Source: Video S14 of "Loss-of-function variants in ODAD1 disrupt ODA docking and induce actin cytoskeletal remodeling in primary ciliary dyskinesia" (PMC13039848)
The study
The authors take nasal epithelial cells from healthy people and from PCD patients with variants in ODAD1, a gene for a component of the complex that docks outer dynein arms in motile cilia. They grow the cells at an air-liquid interface (ALI) into airway-like epithelium and examine cilia and cell organisation.

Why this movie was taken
It is one of a set of ALI recordings, one control (S10) and four patients (S11-S14). This culture is from patient PCD-7, homozygous for the splice-site variant c.-41-2A>C, at day 24 of differentiation. It is a single-panel, label-free greyscale recording by high-speed video microscopy (differential interference contrast, 60x oil objective), in M199 medium after mucus removal, at 37 °C. Methods give 255 frames per second; no clock is printed, and many frames in the file are repeats (about 500 distinct of 2000), so playback timing is uncertain. Scale bar 20 µm.

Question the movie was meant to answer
Do the cilia in this patient's culture move, and if so, how fast, how far and in what pattern?

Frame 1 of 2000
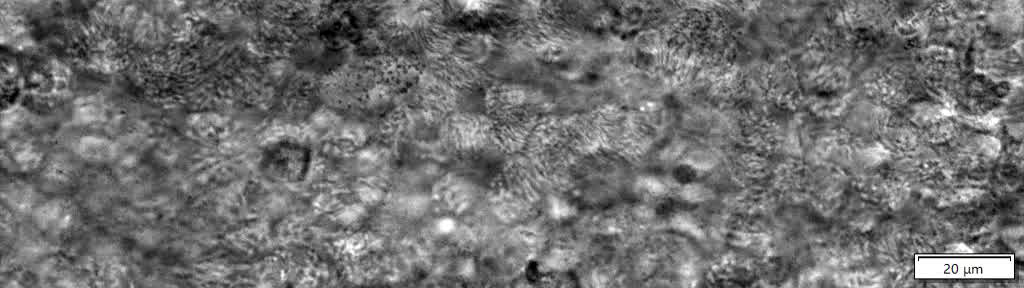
This patient's nasal epithelium has built multiciliated cells by day 24: patches of fine, hair-like striations, each roughly a cell apex wide, fit dense tufts of cilia viewed from above. Smoother areas between them are probably non-ciliated or secretory cells, or ciliated cells out of focus, and the dark-rimmed body among them may be a rounded or shed cell.

In healthy airway, each cilium bends because dynein arms slide its nine outer doublet microtubules against one another. Outer arms supply much of the power and set beat frequency, while inner arms mainly shape the bend. Neighbouring cilia beat in metachronal waves that carry mucus. ODAD1 belongs to the complex that anchors outer arms to the doublets, so its loss typically leaves cilia assembled but without outer arms. The c.-41-2A>C change hits a splice acceptor upstream of the coding sequence, and probably reduces or removes the protein.

The striations lean in different directions from patch to patch, which could reflect poor alignment between cells or different beat phases caught at one instant. Ciliary shafts look crisp, but short exposures freeze beating cilia too, so this frame shows that cilia formed and not whether they move. The coming frames test whether the remaining motor machinery can bend them.

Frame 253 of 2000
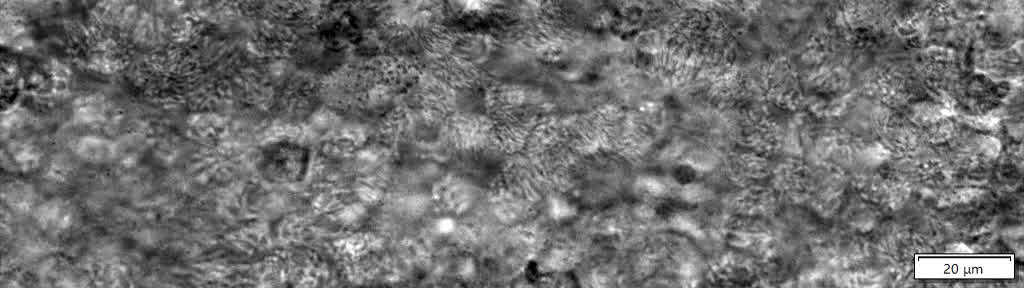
The cilia in this culture make no visible stroke over this interval. In tuft after tuft, the shafts keep the same lean and spacing, and neither waves nor sweeping tips appear. In this study's control culture, filmed the same way, cilia complete a beat in roughly seven or eight distinct frames, so about eight beats would fit here whatever the true clock. Sampling in step with the beat is unlikely to hide motion in every cell.

The persistent lean weakens the idea that patches differ in beat phase, and favours fixed differences in tuft orientation between cells. What does move is loose material: the dark-rimmed body creeps about 0.25 µm past the still tufts, and a dark body elsewhere in the field drifts about 0.6 µm on a different heading. Both glide steadily without the back-and-forth of a stroke, so slow flow in the medium is a more likely cause than ciliary push.

Probably, losing ODAD1 leaves the doublets without docked outer arms, and the remaining inner arms cannot generate a beat. Dynein arms themselves are not visible here.

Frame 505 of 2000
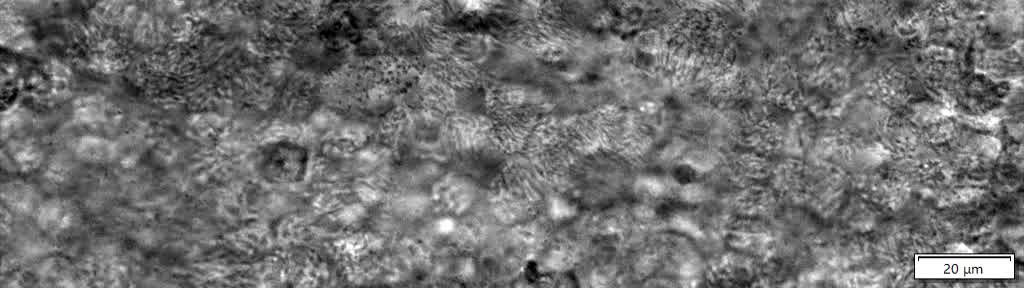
The cilia remain without a visible beat, extending the earlier stillness: the tufts keep their lean and spacing, and no wave crosses from one cell to the next. The only steady change is the slow glide of loose bodies: the dark-rimmed one moves on by another quarter of a micrometre, and blurred texture around it creeps the same way, while the sharply focused tufts do not follow. Material lying above the cilia, rather than the epithelium itself, is therefore probably what moves.

One patch carries dark dots that may be ciliary tips seen end-on, though they could be granules. They hold their places, so if they are tips, they are not tracing the circles of a rotary beat either.

Stillness in every tuft fits a defect shared by all the cells, such as missing outer arms. The study's control culture beats across its whole field, so the method would have caught beating. Energy depletion or poor health of this particular culture could also stop the cilia, and this recording alone cannot rule those out.

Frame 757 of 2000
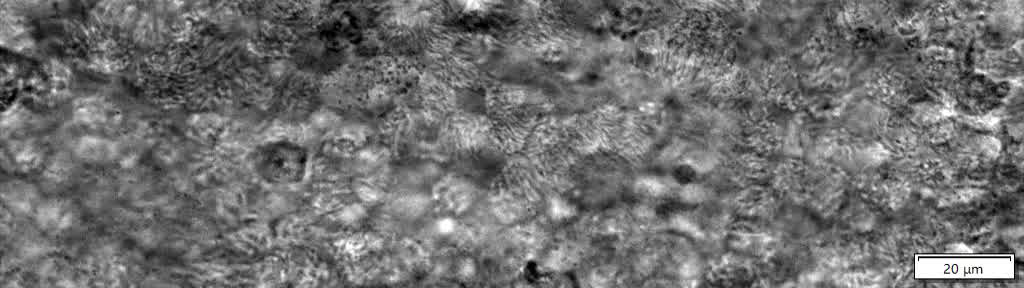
The cilia still make no visible stroke: the tufts keep their lean and spacing, and the dark dots that may be ciliary tips hold their places. Loose bodies keep gliding over them, the dark-rimmed one by about a quarter of a micrometre and the dark body farther along the epithelium by about 0.9 µm, roughly at a right angle to it. Different headings rule out a simple shift of the whole culture, and fit a slow curving flow in the medium, though its source is not visible.

The control culture would have completed about 25 beats over the same number of distinct frames so far. Sustained normal beating is therefore excluded in the tufts in focus, but a rare or very slow twitch could still fall outside the recording. In other patients with ODAD1 variants most cilia are immotile and a few keep a stiff, dyskinetic beat (PMC8835943), probably powered by inner arms. None is evident here, so any remaining motor activity is probably too weak, too small or too infrequent to show as bending in this recording.

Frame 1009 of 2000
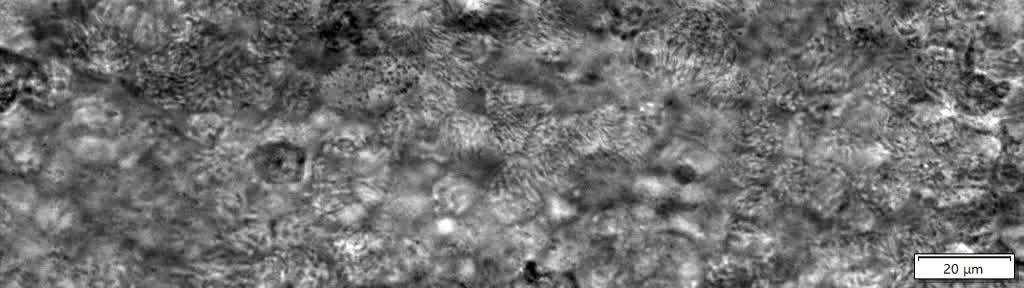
The cilia still make no visible stroke, and after about half the recording the tufts have kept the same lean. The dark dots that may be ciliary tips stay as sharp and as well placed as before, so they give no sign of moving or leaving focus.

The body with the dark rim slides on by another quarter of a micrometre, about one micrometre since the start, while the striations beside it do not swing back and forth. Because it travels past fixed neighbours, it is more likely a loose or weakly attached cell or body lying over the tufts than one still seated in the epithelium. Its motion is even and one-way, as expected for passive drift and unlike pulses from a beating tuft.

Cilia beating like the control's would have completed about 33 beats in this time. The stillness therefore points to sustained immotility rather than a pause between strokes, probably because inner arms alone cannot drive bending here, although rare twitches remain possible.

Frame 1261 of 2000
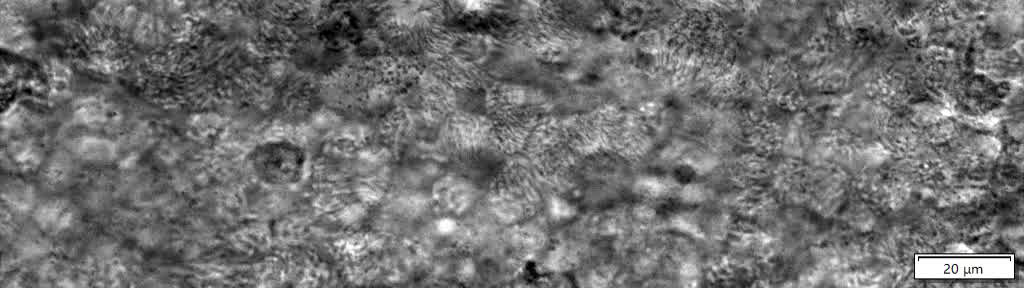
The cilia again make no visible stroke: every tuft that can be followed keeps its lean, and the dark dots that may be ciliary tips stay in place. The dark-rimmed body continues its slow glide of about a quarter of a micrometre and now looks rounder than at the start. It may be turning or changing shape, but it is also passing over different tufts, so detachment or rounding up cannot be read from its outline alone.

The unchanged mix of tuft directions adds to the case for fixed differences in orientation. In frog skin and mouse brain ependyma, beating and the flow it creates help turn the ciliary bases toward a common direction. Cilia that never beat would lack that feedback, so immotility could have contributed to the poor alignment here. This is a guess, because cultured airway cells often align imperfectly even when healthy, and basal bodies are not resolved in this recording.

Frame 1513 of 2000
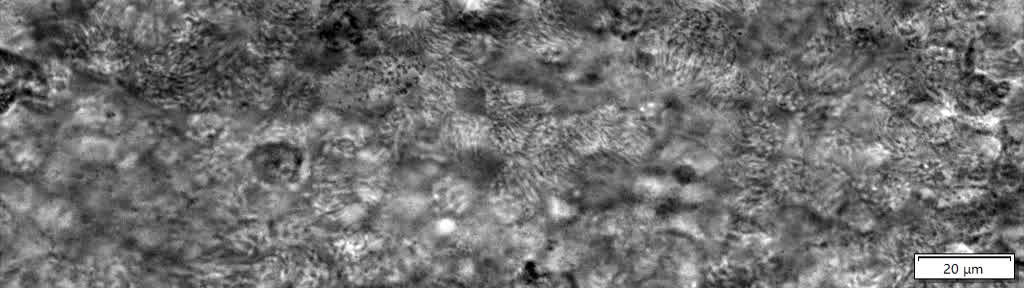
The cilia remain without a visible stroke: their tufts keep the same lean and spacing, while the dark-rimmed body glides another quarter of a micrometre past the unmoving striations beside it. The same number of distinct frames so far would hold about 50 beats of the control culture, so the answer so far is no measurable beat frequency, amplitude or pattern.

Thick mucus is an unlikely brake, because it was removed and the cells were filmed in thin culture medium at 37 °C. Loose bodies sliding freely just above the tufts agree with that, since they are not visibly held in a stiff gel. This favours a fault inside the cilia over an outside load, probably too little dynein force on the doublets once outer arms cannot dock, though poor cell health remains possible. In the airway, cilia like these could not propel mucus, and people with PCD rely largely on coughing to clear it. This recording shows the missing stroke, but does not measure clearance itself.

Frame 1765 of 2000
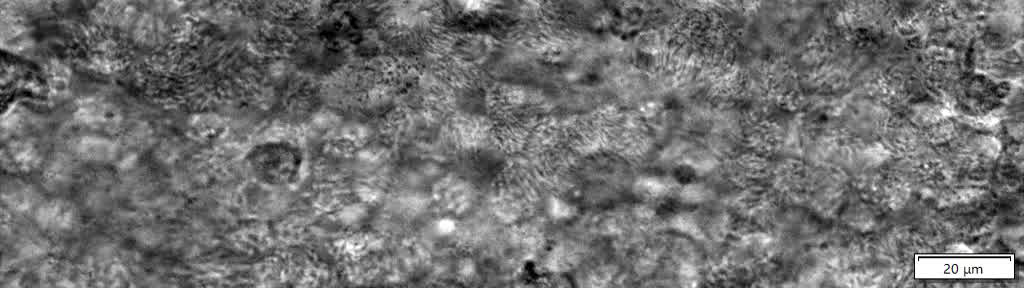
The cilia still make no visible stroke: the tufts keep their lean and spacing, and the dark dots that may be ciliary tips hold their places. The control culture would fit about eight beats into this interval. The dark-rimmed body slides on slightly and its inner texture changes a little as it goes, but nothing shows whether that is granules moving or the body passing over new background.

The pattern itself helps narrow the likely fault. In other PCD work, radial-spoke defects that destabilise the central pair leave cilia circling or beating with a reduced sweep (PMC4049301). DNAH11 defects can leave a fast, hyperkinetic beat, although some such patients have nearly static cilia (PMC7690114). Losing outer arms or their docking complex usually gives still or barely flickering cilia. The absence of any stroke here fits the last group best, though some other genotypes also give immotile cilia, so motion alone cannot identify ODAD1 loss.

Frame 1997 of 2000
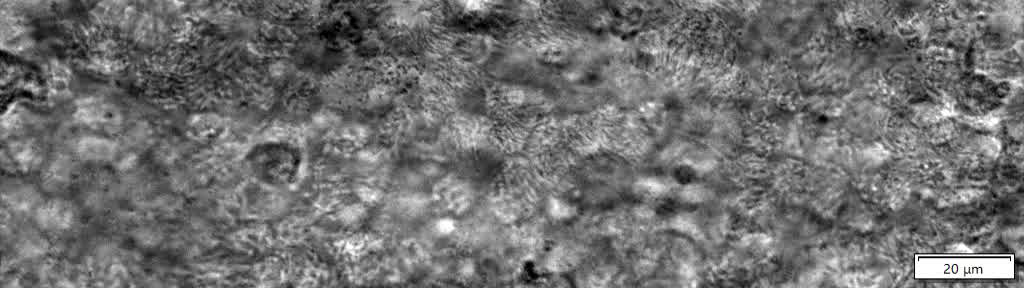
The cilia stay without a visible stroke to the end of the recording: the tufts keep their lean and spacing. The dark-rimmed body, still gliding, has by now moved about 2 µm past them since the start, and the dark body farther along about 5 µm on a different heading. The whole record would hold about 65 beats of the control culture, so this culture shows no measurable beat frequency, amplitude or pattern, although rare or very small twitches remain possible.

The cells therefore appear to have separated two steps, building cilia and powering them. From other work, intraflagellar transport extends the ciliary shaft without needing docked outer arms, which would explain dense tufts that do not beat. The splice variant probably leaves too little ODAD1 to dock those arms. Confirming that would need transcript analysis, staining for an outer-arm heavy chain such as DNAH5, or electron microscopy of the doublets; restoring beating with normal ODAD1 would test cause directly.

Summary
By day 24 this patient's nasal epithelium has built dense ciliary tufts on many cells. In healthy airway, docked outer dynein arms supply much of the force that slides the doublets and bends each cilium. Here the tufts keep the same lean and spacing from frame 1 to 1997, and no stroke or metachronal wave appears. In the control culture the same number of distinct frames holds about 65 beats. At 255 distinct frames per second the control would beat about 33 times a second, too fast for human airway cilia (normal about 7.5 to 15.5, PMC4049301), so the recording probably covers several seconds rather than two. The splice variant probably leaves too little ODAD1 to dock outer arms, so inner arms alone cannot drive a beat, though neither protein is visible.

Not everything is still. Loose bodies and blurred material glide slowly and steadily past the fixed tufts, among them the dark-rimmed body, which is therefore more likely a loose or weakly attached cell than one seated in the epithelium.

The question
The cilia show no beat, so this culture yields no measurable frequency, amplitude or beat pattern. No part of the field carries a rhythm at ordinary beat rates, whereas the control culture beats across its whole field. In a sharply focused tuft, a regular sway of about 0.05 µm, or a single shared twitch of about 0.1 µm, would have stood out. Movements smaller than that, lone cilia twitching, rare events outside the recording and blurred cells cannot be judged. This movie alone cannot attribute immotility to ODAD1; that needs the molecular evidence, and a check that this culture was otherwise healthy.

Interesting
First, loose material drifts along a curved path: the dark-rimmed body by about 2 µm and another dark body by about 5 µm at roughly a right angle to it, while the tufts shift by no more than about 0.1 µm. Different headings exclude stage drift as the whole cause. Slow residual flow of the medium is the likeliest explanation; active cell movement is possible and ciliary push unlikely. I am sure of the drift, unsure of its cause. Tracer beads at several heights above a culture with and without cilia would separate these.

Second, tufts lean in different directions between cells. Missing flow feedback may have left basal bodies poorly aligned, but healthy cultures also align imperfectly. Confidence in the cause is low. Basal-foot staining against controls, with and without imposed flow, would test it.

Third, the dark dots on one cell keep their number, contrast and places to the end. If they are ciliary tips seen end-on, those cilia are neither sweeping nor circling; if they are granules, they are not being released or transported on this timescale. Confidence in their identity is low. Focal stacks with a cilia label and a secretory marker would decide.

